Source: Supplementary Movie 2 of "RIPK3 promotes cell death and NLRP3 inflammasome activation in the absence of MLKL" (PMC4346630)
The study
The authors use mouse macrophages and arthritis models to test how the kinases RIPK1 and RIPK3, and the inhibitor of apoptosis proteins (IAPs), affect cell death and inflammatory signalling after Toll-like receptor stimulation.

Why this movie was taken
To compare macrophages grown from foetal liver of four genotypes under three treatments. There are 12 labelled panels. Rows, top to bottom: wild type (WT), ripk1-/-, ripk3-/-, ripk1-/- ripk3-/-. Columns, left to right: LPS (bacterial lipopolysaccharide) alone; LPS + Cp.A (a compound that antagonises IAPs); LPS + QVD (Q-VD-OPh, a caspase inhibitor) + Cp.A. Green is CellTracker Green, loaded into the cells beforehand; red is propidium iodide in the medium, which stains cells whose plasma membrane has lost integrity (read as dead). Widefield time lapse, 10x, one image every 30 min; printed clock 60 to 870 min (the zero point of the clock is not stated). No scale bar.

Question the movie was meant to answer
Does cell death over time differ between genotypes and treatments, and if so, in which panels and when?

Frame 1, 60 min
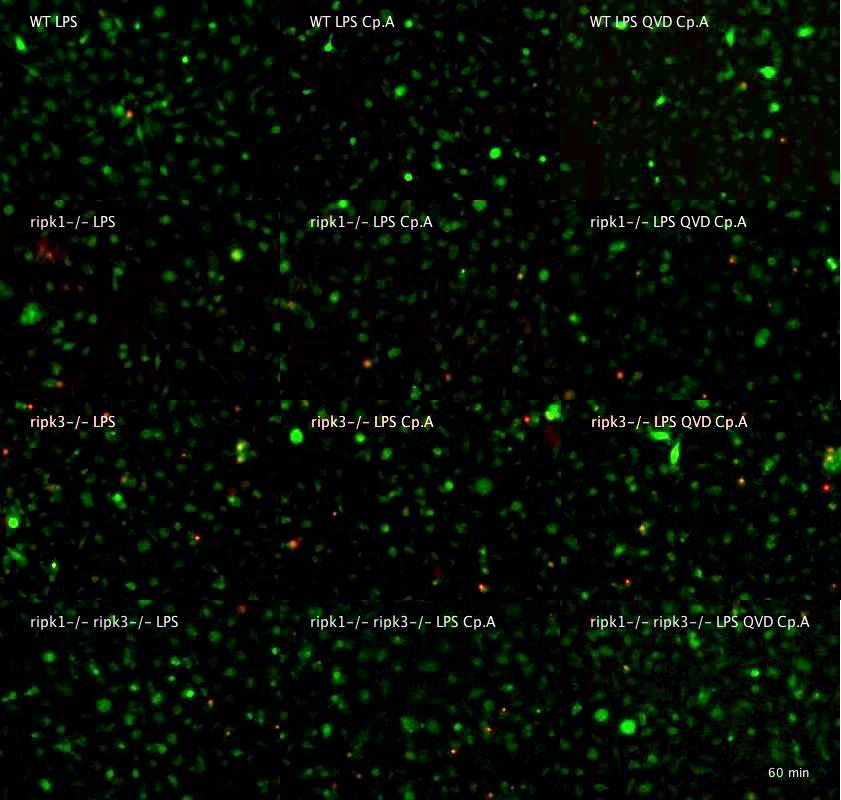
These macrophages detect LPS through TLR4, which drives inflammatory gene expression, including TNF. From other work, TLR4 (through its adaptor TRIF) and TNF receptors can also engage RIPK1, RIPK3 and caspase-8. IAPs ubiquitylate RIPK1 and restrain this death machinery, so macrophages normally survive LPS and keep signalling. Cp.A removes that restraint, opening two routes: caspase-8-driven apoptosis, or necroptosis, in which RIPK3 activates the membrane-disrupting protein MLKL. Active caspase-8 normally suppresses necroptosis, so adding QVD should block apoptosis and favour the RIPK3 route. The knockouts ask which kinase each route needs, and whether RIPK3 can be engaged without RIPK1. Propidium iodide reports membrane rupture, so it marks necroptosis but also late apoptosis, and cannot alone tell them apart.

At 60 min, nearly all cells in every panel are still intact: they retain CellTracker and exclude propidium iodide, including wild-type cells given Cp.A with or without QVD. The few propidium iodide-positive cells are scattered across treatments and look somewhat commoner in the ripk3-/- row, even with LPS alone, so they probably reflect background death from culture or handling. CellTracker brightness varies from cell to cell, probably through uneven loading and cell thickness. No treatment-dependent death is evident yet; later death should be judged against each panel's own baseline.

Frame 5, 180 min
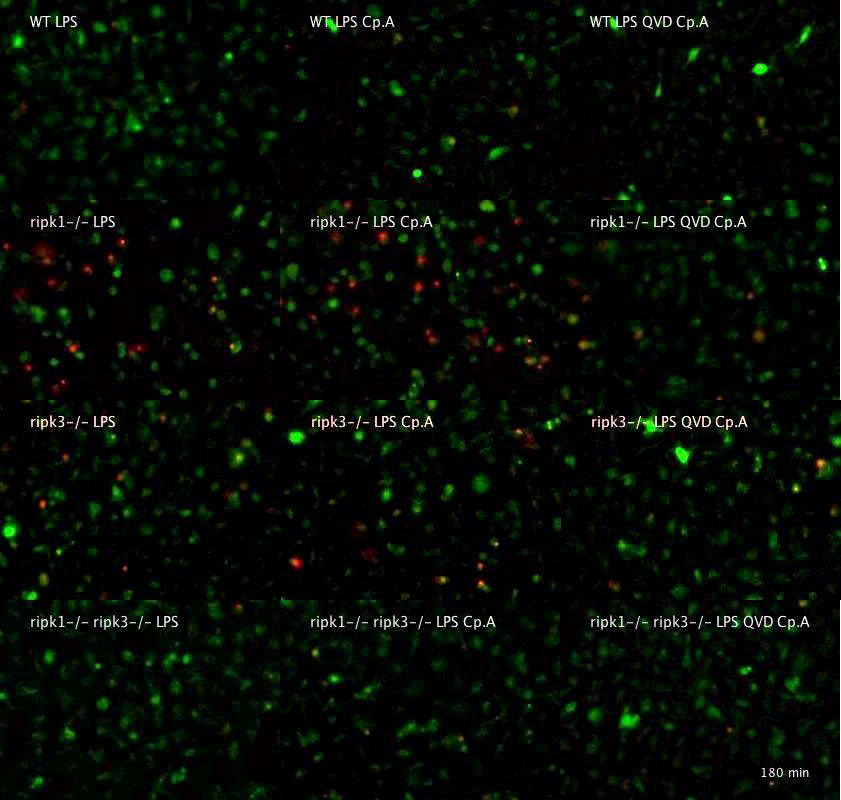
Macrophages lacking RIPK1 are the first to die after LPS. Propidium iodide-positive cells accumulate from about 90–120 min and are roughly four to six times more numerous by 180 min in ripk1-/- cells given LPS, with or without Cp.A, while many neighbours stay intact. LPS is the likely trigger, but there is no untreated culture, and human RIPK1-null macrophages also die unstimulated, through caspases [PMC6155173]. Cp.A adds no obvious extra killing so far, as expected if RIPK1 is already missing as a survival scaffold: in other work, RIPK1 restrains caspase-8 and stabilises the TRAF2–cIAP1 complex.

QVD keeps ripk1-/- cells near baseline despite Cp.A, so this early rupture probably needs caspases, fitting caspase-8-driven apoptosis that has progressed to lysis. RIPK3-driven necroptosis has not visibly replaced it. Yet the double-knockout cells also survive, suggesting RIPK3 contributes, perhaps by linking TRIF to caspase-8 rather than through MLKL; differences between cultures remain possible.

Wild-type cells remain largely intact under all treatments, and ripk3-/- cells stay near their raised background.

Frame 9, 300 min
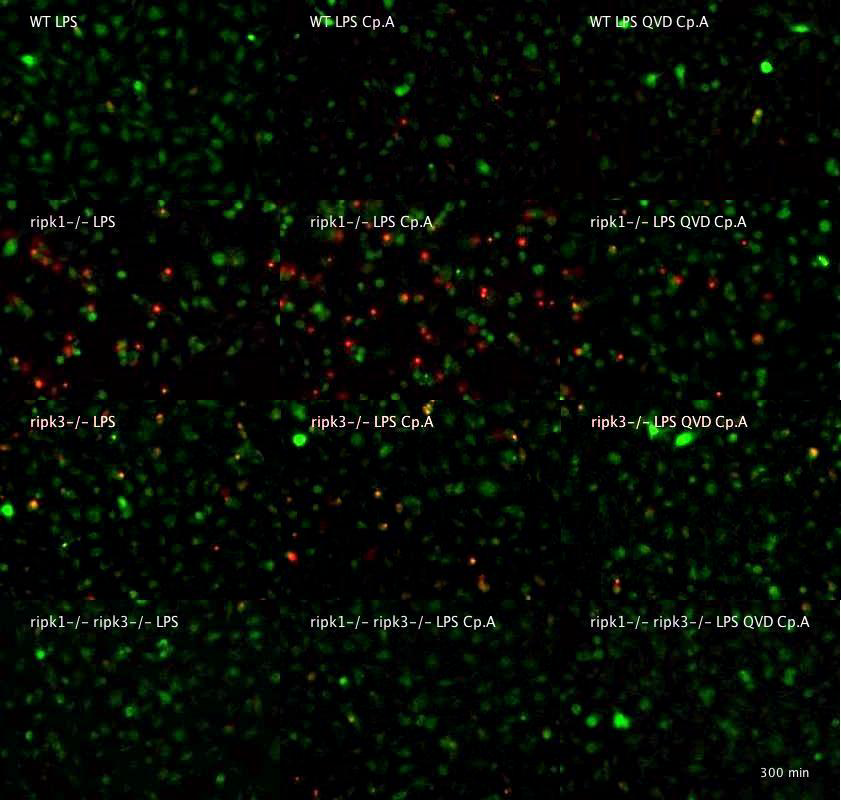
Death keeps spreading through the ripk1-/- macrophages one cell at a time, so individual cells probably cross the threshold for caspase-8 activation at different moments. Propidium iodide-positive cells persist and new ones join them, most clearly with LPS + Cp.A, but many neighbours still exclude the dye. That panel now looks somewhat worse than LPS alone, so Cp.A may be adding some killing by removing residual IAP protection; differences in cell density could also explain it.

QVD's protection of ripk1-/- cells now looks partial: from about 240 min, a modest number of new, compact propidium iodide-positive cells appear. This may be the start of necroptosis, with TRIF engaging RIPK3 without RIPK1, although incomplete caspase inhibition is possible. The double-knockout cells given the same treatment stay intact, which favours a RIPK3 requirement.

Wild-type cells, including those given QVD + Cp.A, remain near baseline, and ripk3-/- cells show no clear rise above their background.

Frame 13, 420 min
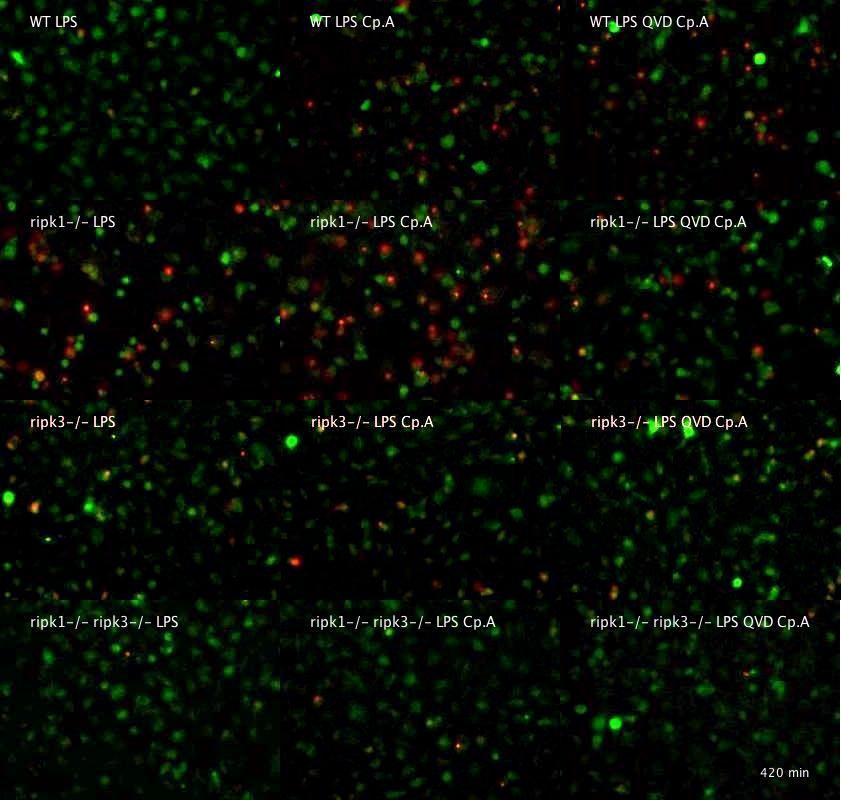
Wild-type macrophages now begin to die, but only where Cp.A has disabled their IAPs. Propidium iodide-positive cells start to increase at about 360–390 min both with and without QVD, QVD-treated cells being at least as early, and reach several times their baseline in both by 420 min. LPS alone leaves wild-type cells intact, so IAPs are what let them tolerate TLR4 signalling. The lag behind the ripk1-/- cells may reflect time needed to make TNF and assemble RIPK1–RIPK3 complexes.

QVD does not prevent this death, and ripk3-/- cells stay near background in both Cp.A treatments, which points to RIPK3-driven necroptosis when caspases are blocked. Without QVD, RIPK3 also seems to be needed so far, but caspase-8 may contribute.

In ripk1-/- cells, the early wave is already running out: dead cells have hardly increased since about 300 min with LPS alone, and stop rising by about 360 min with LPS + Cp.A, where they now outnumber intact cells more heavily. Many survivors are round and compact. With QVD, death has barely advanced, so necroptosis without RIPK1 gains no further support. Double-knockout cells remain largely intact.

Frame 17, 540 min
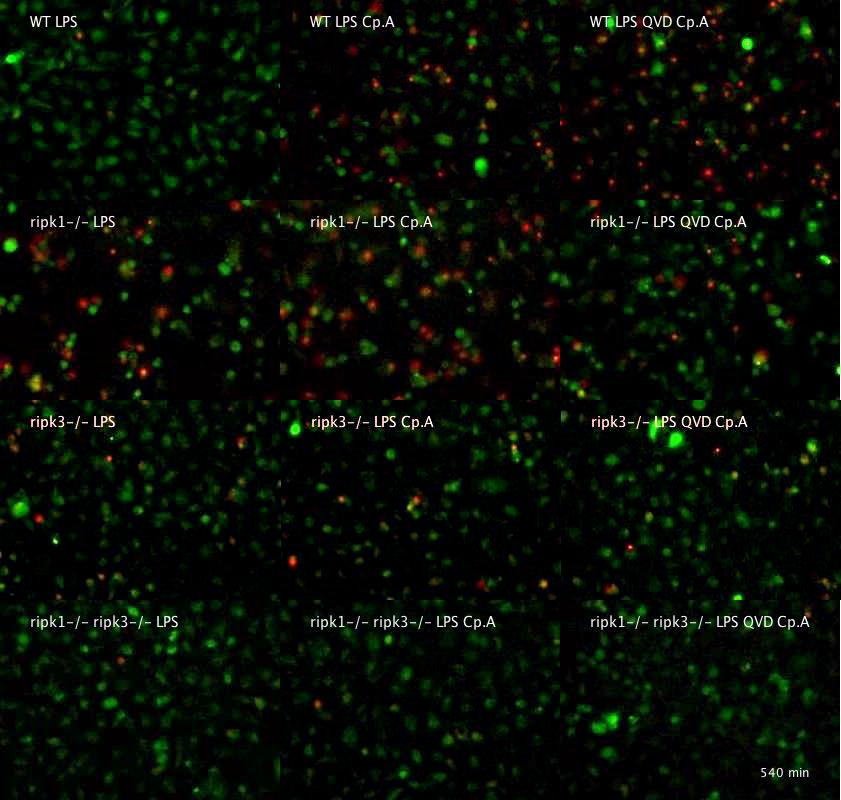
Necroptosis now appears to be sweeping through wild-type macrophages given LPS + QVD + Cp.A. Their propidium iodide-positive cells about double between 420 and 480–510 min, and by 540 min clearly outnumber those in wild-type cells without QVD, where death rises more slowly. Blocking caspases therefore does not merely fail to rescue these cells; it probably speeds their death, because caspase-8 can no longer restrain the RIPK1–RIPK3 complex. RIPK1 may be the substrate that matters: preventing cleavage of RIPK3 alone does not hasten necroptosis in mouse macrophages [PMC11094093]. LPS alone still leaves wild-type cells intact.

RIPK1 looks necessary for this wave: ripk1-/- cells given QVD + Cp.A gain few, if any, dead cells, while ripk3-/- and double-knockout cells stay near background. This further weakens the idea of strong RIPK1-independent necroptosis.

In ripk1-/- cells given LPS with or without Cp.A, death stays on its plateau. Many rounded cells still exclude the dye with LPS alone, fewer with Cp.A, so rounding need not mean imminent lysis. These survivors may resist caspase-8 activation, although detachment of dead cells could hide continuing loss.

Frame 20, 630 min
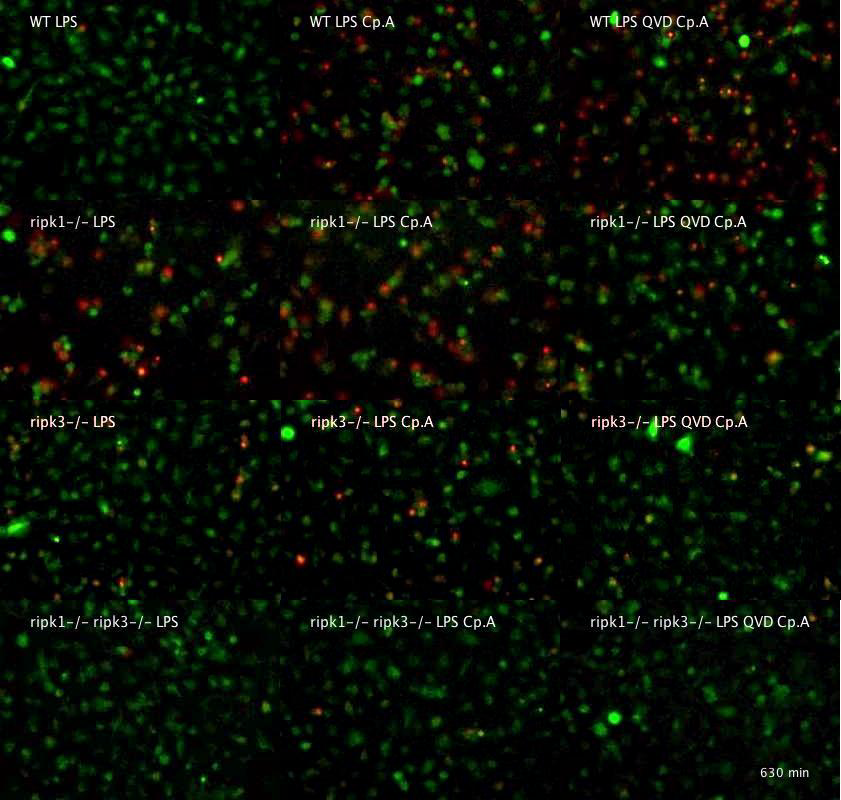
Necroptosis probably continues to consume wild-type macrophages given LPS + QVD + Cp.A. Propidium iodide-positive cells keep accumulating and now make up much of the culture, with no sharp new burst, so the steep phase seems to be easing as fewer susceptible cells remain. Without QVD, wild-type death also advances, but many cells stay intact, consistent with caspase-8 limiting necroptosis while perhaps killing some cells itself.

In ripk3-/- cells given LPS + Cp.A, a few more cells take up dye by 630 min. This small rise could be the start of slow caspase-8-driven apoptosis, since no comparable rise appears with QVD, but it is close to this row's background. Double-knockout cells remain intact, and ripk1-/- cells gain only occasional new deaths.

With LPS alone, one bright ripk3-/- macrophage meets a dead neighbour, whose dye signal overlaps it and is then no longer distinct. It may have engulfed the corpse, so clearance could make dead-cell counts underestimate cumulative death.

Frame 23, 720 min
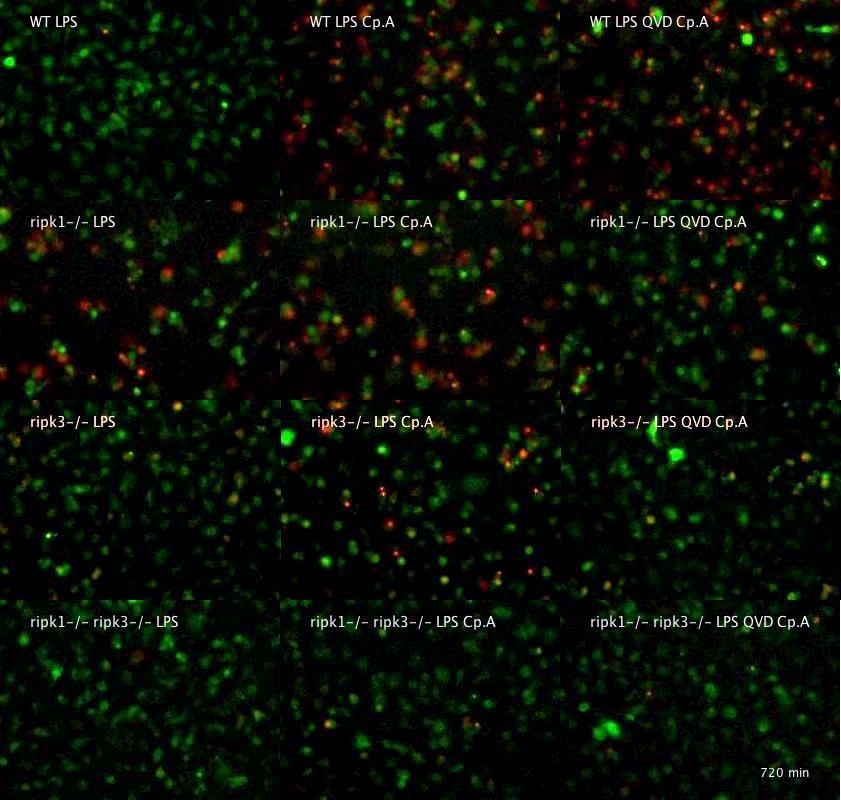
Without RIPK3, loss of IAP function now seems to kill macrophages slowly by another route. The ripk3-/- cells given LPS + Cp.A gain further propidium iodide-positive cells, and more of the intact ones look compact and separated. No comparable rise occurs in ripk3-/- cells with LPS alone or with QVD added, which strengthens the case for delayed, caspase-8-driven apoptosis; rupture would then be its late, lytic stage. The increase is still modest. Double-knockout cells given LPS + Cp.A remain largely intact, so this slower death probably needs RIPK1.

Wild-type cells given Cp.A without QVD also die faster now: their dead cells increase by about 40% from 630 min, and probably more than half of the culture is permeable. Slow apoptosis may be adding to necroptosis here too. With QVD, necroptosis is slowing because few intact cells remain. The ripk1-/- cultures barely change.

With LPS alone, ripk3-/- cells lose several distinct propidium iodide-positive bodies, leaving fainter dye signal that partly overlaps CellTracker-bearing cells. Surviving macrophages may be engulfing and degrading corpses, although detachment or defocus could also explain it.

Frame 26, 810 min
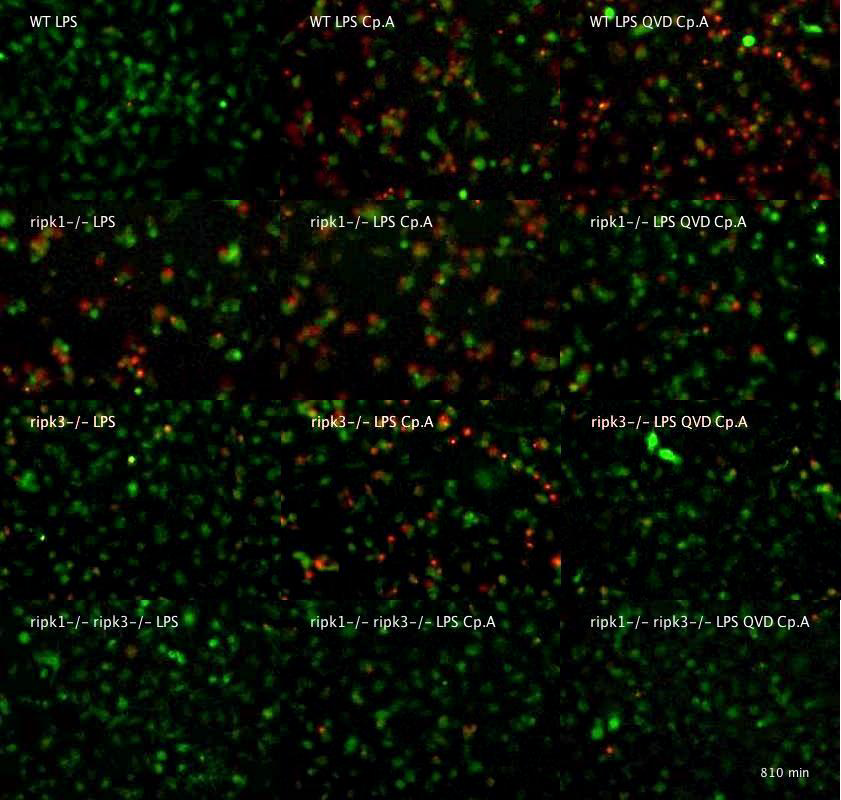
Slow, RIPK3-independent death is now clearly under way in ripk3-/- macrophages given LPS + Cp.A. Their propidium iodide-positive cells nearly double from 720 min, making this the culture that changes most, although many cells still exclude the dye. With QVD, ripk3-/- cells show no comparable rise, so caspases are probably needed and the dye most likely marks apoptotic cells reaching late lysis. The paper's companion movie of bone-marrow-derived macrophages supports caspase-8: ripk3-/- cells also die late there, but cells lacking both RIPK3 and caspase-8 do not. Losing RIPK3 therefore delays death after IAP loss but does not prevent it. Double-knockout cells given LPS + Cp.A remain largely intact, which still favours RIPK1 as the link to caspase-8.

Many dead ripk3-/- cells shift position between time points, suggesting that dying cells lose adhesion. By 810 min, several are clustered with CellTracker-bearing cells; survivors may be gathering or engulfing corpses, but passive drift is possible.

Wild-type cells with Cp.A, with or without QVD, still gain some dead cells as their last intact neighbours dwindle, while ripk1-/- cultures show little net change. Wild-type cells with LPS alone stay intact.

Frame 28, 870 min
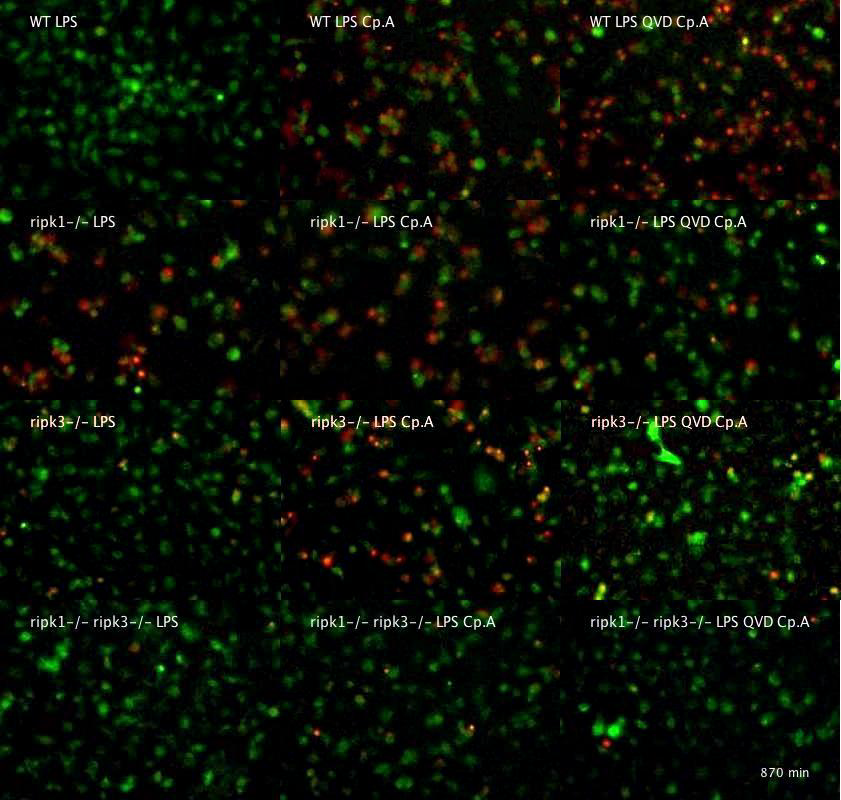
Most cultures end the movie close to their final balance of dead and surviving macrophages. Wild-type cells die only when Cp.A disables IAPs, most heavily with QVD, which points to necroptosis; ripk1-/- cells die early with LPS alone or with Cp.A, and QVD largely spares them. In ripk3-/- cells given LPS + Cp.A, dead cells keep shifting and clustering; their number still edges up and intact cells keep thinning out, so the slow, probably apoptotic wave has not clearly ended.

With QVD, ripk3-/- cells remain mostly intact: the sudden brightening across that culture, by a similar factor in both dyes, is a change in display rather than biology. Two of its brightest macrophages stretch and become joined by a thin process, showing they are still alive and motile.

Double-knockout cells given LPS + Cp.A show a few compact propidium iodide-positive cells at 840–870 min, about as many as at 60 min, so no wave has started. Losing both kinases therefore protects in all three treatments, at least over this period.

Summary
TLR4 signalling can lead to survival or death in these macrophages, depending on IAPs, RIPK1, RIPK3 and caspases. At 60 min, nearly all cells exclude propidium iodide. Macrophages lacking RIPK1 die first: with LPS alone or with Cp.A, membrane rupture rises from about 90–120 min and largely levels off by about 300–360 min. QVD mostly prevents this, so it is probably caspase-driven death ending in lysis. Wild-type cells tolerate LPS to 870 min but start dying at about 360–390 min once Cp.A disables IAPs, with or without QVD. With QVD, rupture climbs steeply to about 510 min, then slows as few intact cells remain, as expected for necroptosis released from caspase-8 control; without QVD it is slower but also reaches most cells. Macrophages lacking RIPK3 avoid this wave, but with LPS + Cp.A they die slowly from about 630 min, still rising near the end, and QVD largely prevents it. Double-knockout cells mostly survive everything. Together, RIPK1 seems to restrain death after LPS alone yet promote it once IAPs are lost.

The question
Yes, death differs by genotype and treatment. It is early in ripk1-/- cells with LPS or LPS + Cp.A (clear by 180 min, extensive at 300 min), intermediate in wild-type cells with Cp.A (clear by 420 min) and heaviest with added QVD (540–870 min). It is late in ripk3-/- cells with LPS + Cp.A (clear from 720 min). Wild-type and ripk3-/- cells with LPS alone, ripk3-/- cells with QVD, and all double-knockout cultures stay near baseline; ripk1-/- cells with QVD rise modestly, mainly between 240 and 300 min. The movie answers whether, where and when clearly, but the mechanism only partly: propidium iodide cannot separate necroptosis from late apoptosis, and each panel is one field without untreated or QVD-only controls, so spontaneous death of ripk1-/- cells is not excluded. The companion movie shows the same order in wild-type and ripk3-/- bone-marrow-derived macrophages, and no late death when caspase-8 is missing as well as RIPK3, supporting caspase-8 as the slow route.

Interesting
Removing RIPK3 protects ripk1-/- macrophages from LPS, although QVD also largely protects them (with Cp.A present). RIPK3 may therefore help activate caspase-8 as a scaffold rather than through MLKL. Human RIPK1-null macrophages differ: LPS kills them through RIPK3 despite caspase inhibition [PMC6155173]. The survival difference is clear; the mechanism is a guess. Test: ripk1-/- mlkl-/- cells, kinase-dead RIPK3, and cleaved caspase-8 and phospho-MLKL blots.

A compact minority of ripk1-/- cells given LPS alone still exclude dye at 870 min, long after deaths level off; fewer do so with Cp.A. They may be arrested before lysis, or resistant through higher cFLIP. Moderately sure of the plateau, less of its cause, since corpse loss could hide deaths. Test: single-cell tracking with a caspase reporter, then replating survivors.

In ripk3-/- cells with LPS alone, dead bodies fade or overlap CellTracker-bearing neighbours between about 570 and 720 min. Survivors may clear corpses, masking cumulative death. Low confidence: defocus or detachment could do this. Test: confocal imaging with pH-sensitive corpse labels, with and without cytochalasin D.

